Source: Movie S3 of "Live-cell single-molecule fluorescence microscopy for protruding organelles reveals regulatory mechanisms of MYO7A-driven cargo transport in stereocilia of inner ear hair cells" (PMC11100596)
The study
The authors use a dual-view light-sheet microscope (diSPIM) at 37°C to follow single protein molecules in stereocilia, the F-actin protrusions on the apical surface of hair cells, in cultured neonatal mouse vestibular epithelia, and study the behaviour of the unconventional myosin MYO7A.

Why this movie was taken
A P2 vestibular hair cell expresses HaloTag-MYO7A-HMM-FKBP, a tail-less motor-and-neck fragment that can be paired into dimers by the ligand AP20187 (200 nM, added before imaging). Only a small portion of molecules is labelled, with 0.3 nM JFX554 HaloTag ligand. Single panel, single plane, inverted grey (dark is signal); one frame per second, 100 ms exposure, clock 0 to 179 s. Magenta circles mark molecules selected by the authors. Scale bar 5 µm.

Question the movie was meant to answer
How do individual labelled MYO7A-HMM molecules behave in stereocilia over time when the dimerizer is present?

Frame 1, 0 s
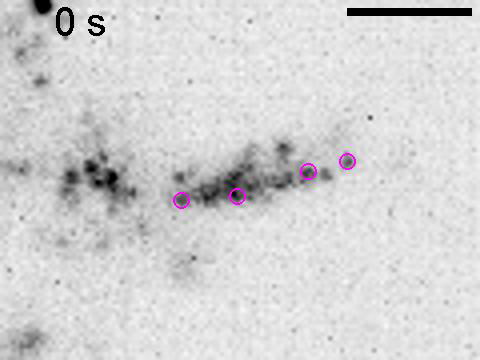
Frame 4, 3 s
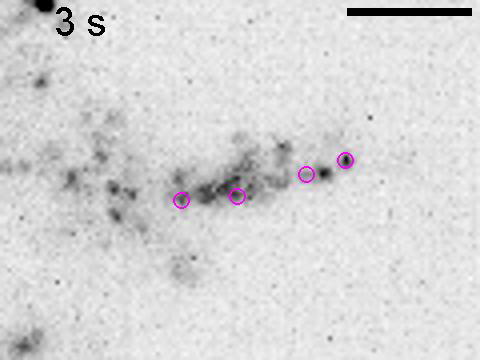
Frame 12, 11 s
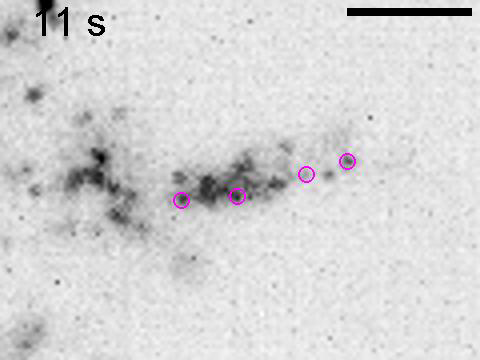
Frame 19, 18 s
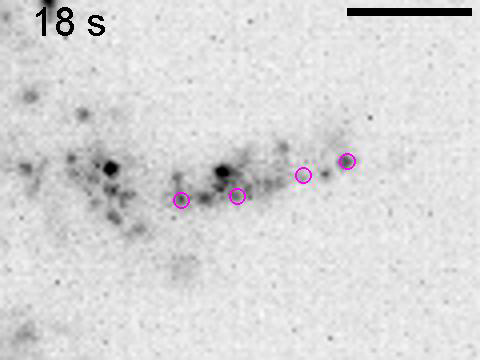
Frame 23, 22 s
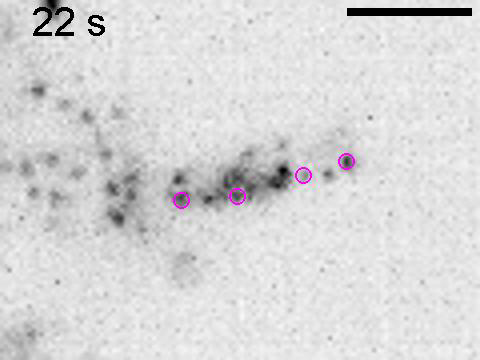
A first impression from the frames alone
The selected molecules do not walk, whichever construct this is; an actin identity is not secured. Seen: the basal and distal marks shift by about 0.1 µm or less over roughly 27-29 s, and the shaft mark by about 0.1 µm or less over 138 s, a net speed below about 1 nm/s. The notes took this as evidence for HaloTag-actin, but the background names dimerizable MYO7A-HMM as most likely. Established: mammalian MYO7A is a slow motor and the stereocilia core renews mainly at tips. Inference: newly expressed actin should then be enriched at tips, yet puncta fill the shaft from its base and are sparse distally, which fits a side-binding motor at least as well. If these are HMM molecules, stationarity under dimerizer would itself be the result: tightly bound, unpaired, blocked, or too slow to resolve in the short tracks. An illustrative walk at 10 nm/s would cover 1.4 µm in 138 s, so the long shaft track would exclude it if it is one molecule.

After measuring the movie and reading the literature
Labelled actin spots in stereocilia barely move
The marked spots stay nearly still because this movie is the authors' control showing labelled actin held in the core of the hair-cell protrusions, not the myosin-motor movie, and the paper already says so.

What is missing or went against this reading comes first. There is no second actin movie, no in-focus fiducial, and the untreated MYO7A movie was not opened. Strict stillness is not what the pixels show: 77 of 105 spot-windows shift tipward, median 1.3 nm/s, and one unmarked distal signal gives 24 nm/s over 102-118 s, partly through exchange of dim spots.

The first reader was right that the circled spots do not walk like a motor. Three of the four circled spots were fitted; they shift about 1-2 nm/s along the bundle and about 1 nm/s across it, and only the shaft's shift is clearly above zero. The circles themselves were placed by hand. A blurred object drifts the same way at a similar rate, though mostly later, and camera hot pixels stay fixed, so the file was apparently not drift-corrected. Drift or bending is therefore the likely, but unproven, source of the creep. Artificial spots at 5-30 nm/s were recovered in 9 of 9 trials, but 100 nm/s in only 1 of 3, so fast runs in the crowded shaft could be missed by tracking. Two of four spots vanish in one frame, as single dyes do; the shaft spot fades gradually, so it need not be one molecule.

Which protein this is does not depend on those numbers. Fig. 1e of the source, labelled HaloTag-actin, shows this cell, and its kymogram carries the same four landmark streaks as mine. The S1 legend's circles mark puncta that stay and then vanish; the S3 legend's mark movers. The real dimerizer movie is media-5, matching Fig. 2d at 4 of 4 times, where 7 of 7 longer circle tracks move 115-515 nm. media-4 matches non-fused HaloTag in Fig. 1f. File numbers run two ahead of movie numbers for these three files.

The reader argued that new actin should sit at tips. The source shows actin puncta along the shaft at low label. Earlier work found 18 of 40 transfected utricle bundles uniformly labelled at 24 h (PMC4411292), and shaft incorporation after the tip in cochlear cells (PMC12215623).

Seen: one cell, identified as actin, with near-still spots. Untested here: that filament binding is the cause, and what drives the creep. The paper already states the main result, and nothing here bears on MYO7A under dimerizer. Interest is very low.

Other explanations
(1) Dimerized MYO7A-HMM, bound, blocked or slow: about 1%. For: near-still spots and the background's tentative label. Against: Fig. 1e, the legends, and media-5 being the real S3 cell. (2) Untreated MYO7A-HMM (stationary in Fig. 2f): under 1%; different cell, no circles described; its movie was not opened. (3) A real slow tipward movement of actin relative to the cell, about 1-2 nm/s: about 5%. For: 77 of 105 spot-windows tipward, poor timing match with the drift reference. Against: shift across the bundle too, blurred object moving the same way, no hot-pixel sign of drift correction; 7 of 16 tipward in the last window. (4) A few mobile unmarked molecules, such as the distal signal at 102-118 s: possible; spot exchange in dim frames and bending of the tip are not excluded. (5) One molecule in the shaft circle for 138 s: not shown. (6) Repeated frames: excluded, minimum frame difference 6.1 grey levels.

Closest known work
Nearest: PMC11100596 (opened), the source, same cell and same conclusion; nothing is left as new. PMC12402077 (opened), its published version, repeats it. PMC4411292 (opened): EGFP- and dendra2-β-actin in utricle hair cells; stable cores, tip renewal, yet 18 of 40 (45%) fixed transfected bundles uniformly labelled at 24 h; ensemble, over hours. PMC12215623 (opened): new EGFP-actin first at tips, then along the shaft periphery, in cochlear inner hair cells. These two answer the reader's objection that actin should not fill the shaft; neither tracks single molecules.

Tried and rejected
Free-width Gaussian fits were unstable (4 of 28, 35 of 140, 7 of 31 accepted); replaced by bounded fits. The connected-component circle linker fragmented rings in media-5; replaced by Hough fits. Autocorrelation does not separate actin from HMM (0.66 against 0.78 at lag 1), only from non-fused HaloTag. Registration of the bundle is not a clean drift measure because its bright pattern changes. My first report called the three fitted slopes 'common drift' from similar values alone; checks tested this and weakened it.

